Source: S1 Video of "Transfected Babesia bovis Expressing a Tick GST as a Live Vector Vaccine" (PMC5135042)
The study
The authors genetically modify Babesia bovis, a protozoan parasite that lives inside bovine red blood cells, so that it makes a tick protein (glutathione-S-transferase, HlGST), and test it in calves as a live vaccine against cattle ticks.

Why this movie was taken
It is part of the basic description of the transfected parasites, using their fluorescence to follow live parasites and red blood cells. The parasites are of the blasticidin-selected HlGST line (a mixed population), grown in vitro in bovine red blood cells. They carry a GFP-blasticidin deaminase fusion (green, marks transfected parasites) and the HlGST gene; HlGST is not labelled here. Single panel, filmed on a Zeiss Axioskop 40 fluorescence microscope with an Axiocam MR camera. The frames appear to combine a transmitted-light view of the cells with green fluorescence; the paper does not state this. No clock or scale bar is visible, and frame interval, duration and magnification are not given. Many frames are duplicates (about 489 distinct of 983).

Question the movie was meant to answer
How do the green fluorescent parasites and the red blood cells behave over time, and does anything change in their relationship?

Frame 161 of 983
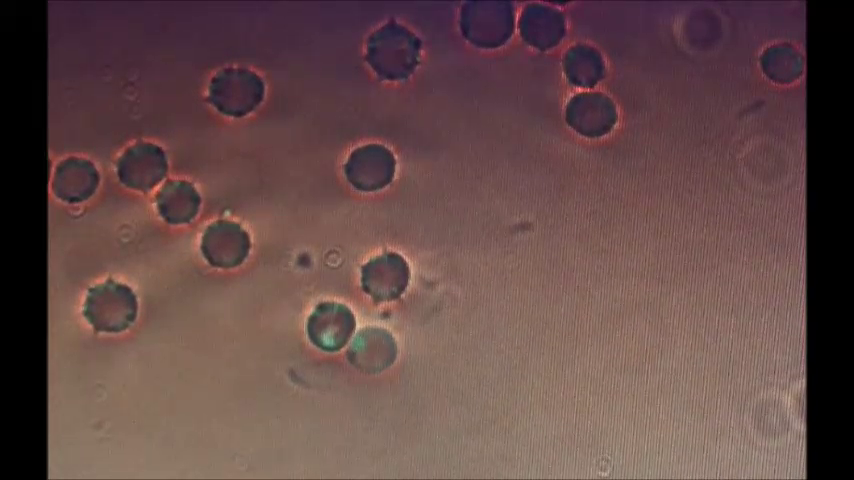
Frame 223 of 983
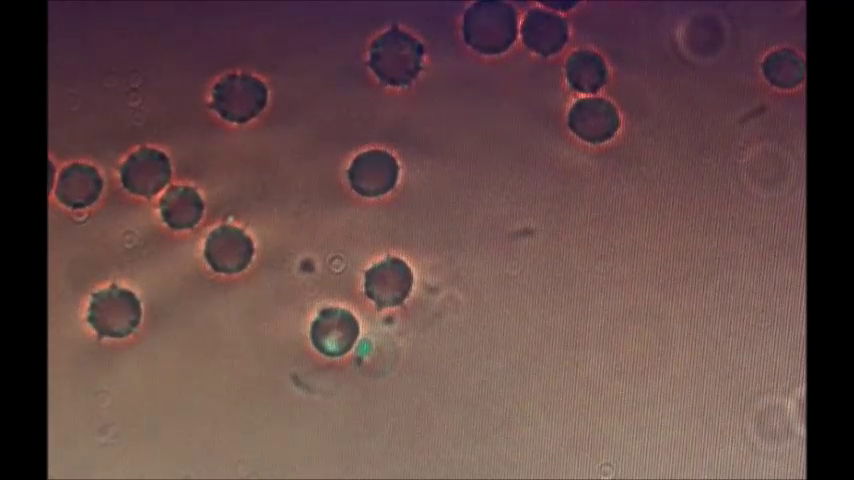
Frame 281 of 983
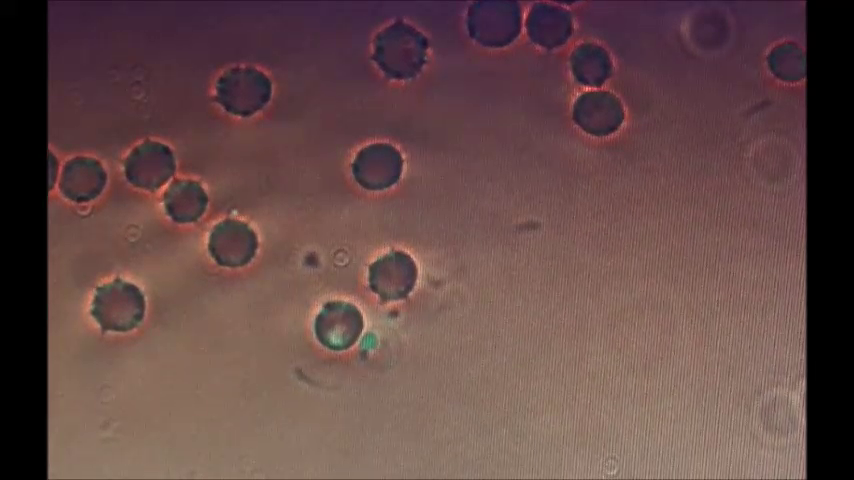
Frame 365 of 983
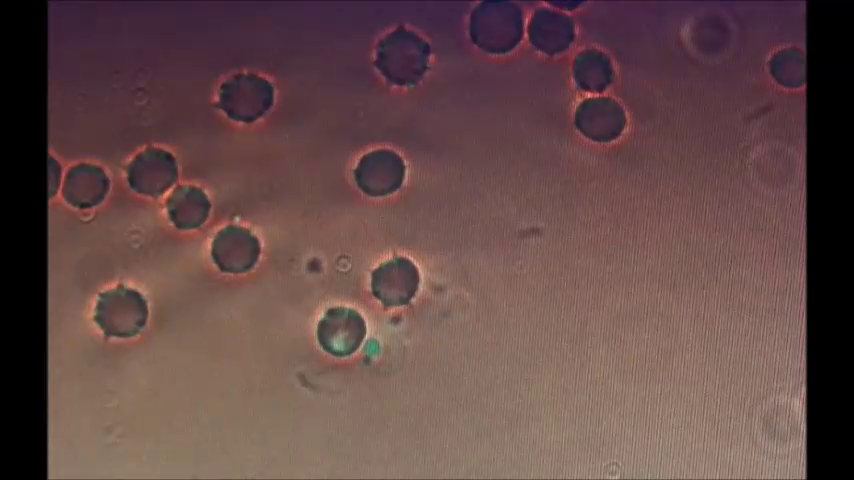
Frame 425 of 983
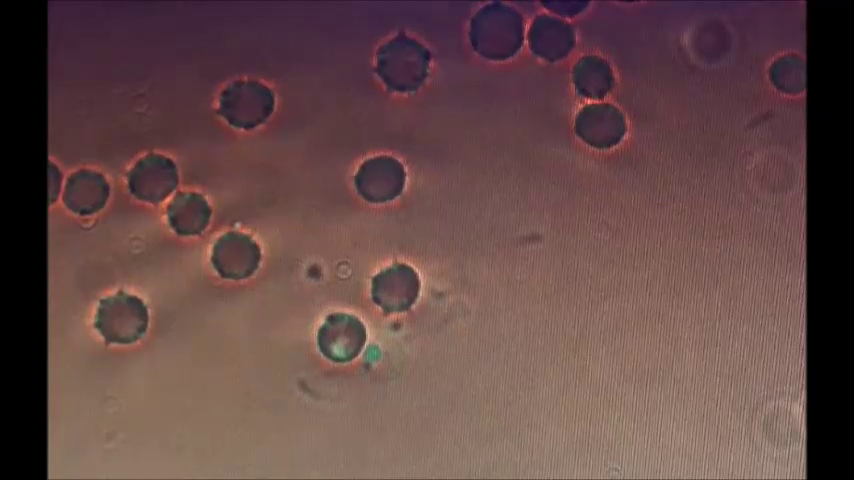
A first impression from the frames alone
Both hosts open first on the faces turned toward each other. Seen in the frame-by-frame notes: the first host bulges and loses its rim beside the contact. Much later the second host's rim fails on the side facing the first, now exposed, parasite. Inference: the contact could concentrate membrane stress. Alternatively the membrane could fail where the parasite lies closest, since the first host's GFP patch sits on the contact side. A third option is that lytic or secreted material from the exposed parasite weakened the neighbour locally. The long delay argues against fast contact lysis but not slow damage. Two events could coincide by chance.

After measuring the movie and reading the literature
Touching infected red cells change first near contact
Of two touching, parasite-infected cattle red cells that burst one after the other, one was seen to leak on the side facing its partner and the other only bulged near the contact without a visible leak, so this single pair cannot show that contact sets where a cell opens.

The tests that would settle this, breach angles in many touching and isolated infected cells and a dark control, cannot be run on this film. It shows one touching pair of infected cells. In 1 of 2 lyses the opening is seen on the side facing the partner; in the other no opening is seen.

The second cell is clear. Its rim is intact through frame 875. At 877 rim contrast on the right and lower right falls to about a quarter of baseline while the opposite side keeps about 95%. The loss is centred at 24-27 degrees, against a contact axis of 30. A dark plume, presumably haemoglobin, leaves at 4-13 degrees, and the neighbouring naked parasite is displaced about 4 pixels in the same step. The cell's own parasite was at 93-96 degrees and moved towards the opening only afterwards. In projection, this membrane did not fail beside its own parasite.

The first cell is weaker evidence. Nothing changes at frame 141. At 151 it bulges about 3 pixels beside the contact (noise 0.26 pixel), with a dark rim and bright halo still around the bulge. Rim loss is first 33-35 degrees off the contact axis, then 70-76 degrees off by 155-159. No one-sided plume was identified, and the contact sector shares a halo with the neighbour. Where this cell opened is unknown.

Cause is untested. Swelling is not a common explanation: the second cell's fitted radius grew from 24.28 to 24.82 pixels, but the first barely changed, 24.69 to 24.75. Contact alone is not enough, because none of about 14 uninfected cells, touching pairs included, had lysed by the end, judged by eye. The exposed parasite cannot explain the first cell. Against chance, random directions would lie this close to the contact in about 3-7% of pairs, or 2-3% using the rim-loss angles. But the pattern was chosen after viewing and the first angle is not a breach angle. I favour ordinary lysis at a local site (about 60%) over contact stress (about 22%).

The nearest paper opened, PMC6148197, reports that Babesia divergens leaves from varied parts of the host membrane. PMC10097772 describes haemoglobin jets in uninfected red cells. The source paper presents the film as parasite escape and infected-cell lysis; the passages read and the figures opened (Figs 2, 5, 6, S1, S3) do not address the side of opening. What remains new is one measured opening facing a lysed partner.

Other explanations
(1) Contact stresses or weakens the membrane locally: about 22%. For: both first changes lie within about 50 deg of the contact; host 1's fitted centre moved about 1.5 px towards host 2 at 151. Against: host 1's first change is an intact-looking bulge; by 877 the partner was only a ghost; touching uninfected pairs survived, so contact alone is not enough.
(2) Material from, or contact with, the exposed parasite weakened host 2: about 10%. For: rim loss and plume within about 1-24 deg of the exposed parasite (28 deg). Against: cannot explain host 1, which went first; rim contrast in 30-degree sectors was still 0.96-1.04 of baseline at 867-875.
(3) The membrane fails beside the cell's own parasite: about 5% as a common rule. Compatible with host 1 (218 deg), contradicted in host 2 (93-96 deg; 1 of 2). Depth is not seen.
(4) Light-induced haemolysis as trigger of both: compatible with the best explanation; 2 of 2 visibly infected and 0 of about 14 uninfected cells lysed; no dark control, untested.
(5) Drift, halo or compression artefact: rejected for host 2; partly applies to host 1.

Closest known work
Nearest: PMC6148197 (opened), B. divergens egress, 265 infected cells; same: Babesia exit with varied sites on the host membrane; differs: other species, human cells, moving merozoites, and no analysis of a touching neighbour in the passages read.
PMC10097772 (opened in passages): electroporated human red cells swell, then emit a haemoglobin jet; it also cites photohaemolysis jets; same: abrupt one-sided plume; differs: isolated uninfected cells.
PMC12872469 (opened in passages): B. divergens egress often starts when the parasite deforms its host (16/21); differs: in host 2 the parasite was away from the opening.
PMC3323635 and PMC8379152 (opened in passages): live GFP B. bovis, rupture and egress; nothing on breach side in the passages read.
PMC5824807 (opened in passages): P. berghei gametocytes, swelling then single pore; different parasite.
Left as new: one measured B. bovis host opening (1 cell) that faces a previously lysed partner and lies away from its own parasite. The causal role of contact is not shown.

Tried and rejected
Whole-frame phase correlation gave false jumps and was replaced by template tracking. Fixed-radius rim contrast exaggerated host 1's loss at 150-180 deg because the rim had moved outwards (a check versus 21). Outside darkening in host 1 after 155 is mostly loss of the phase halo, so it gives no outflow direction. Swelling before lysis as a common cause: rejected, because host 1 did not clearly swell (24.69 to 24.75 px). The own-parasite rule failed in host 2. Automatic tracking of ten uninfected cells: six lost the cell for part or all of the film, so survival is by eye. Searches found no report of contact-directed or propagating lysis in Babesia or red cells; a photohaemolysis search returned nothing relevant.

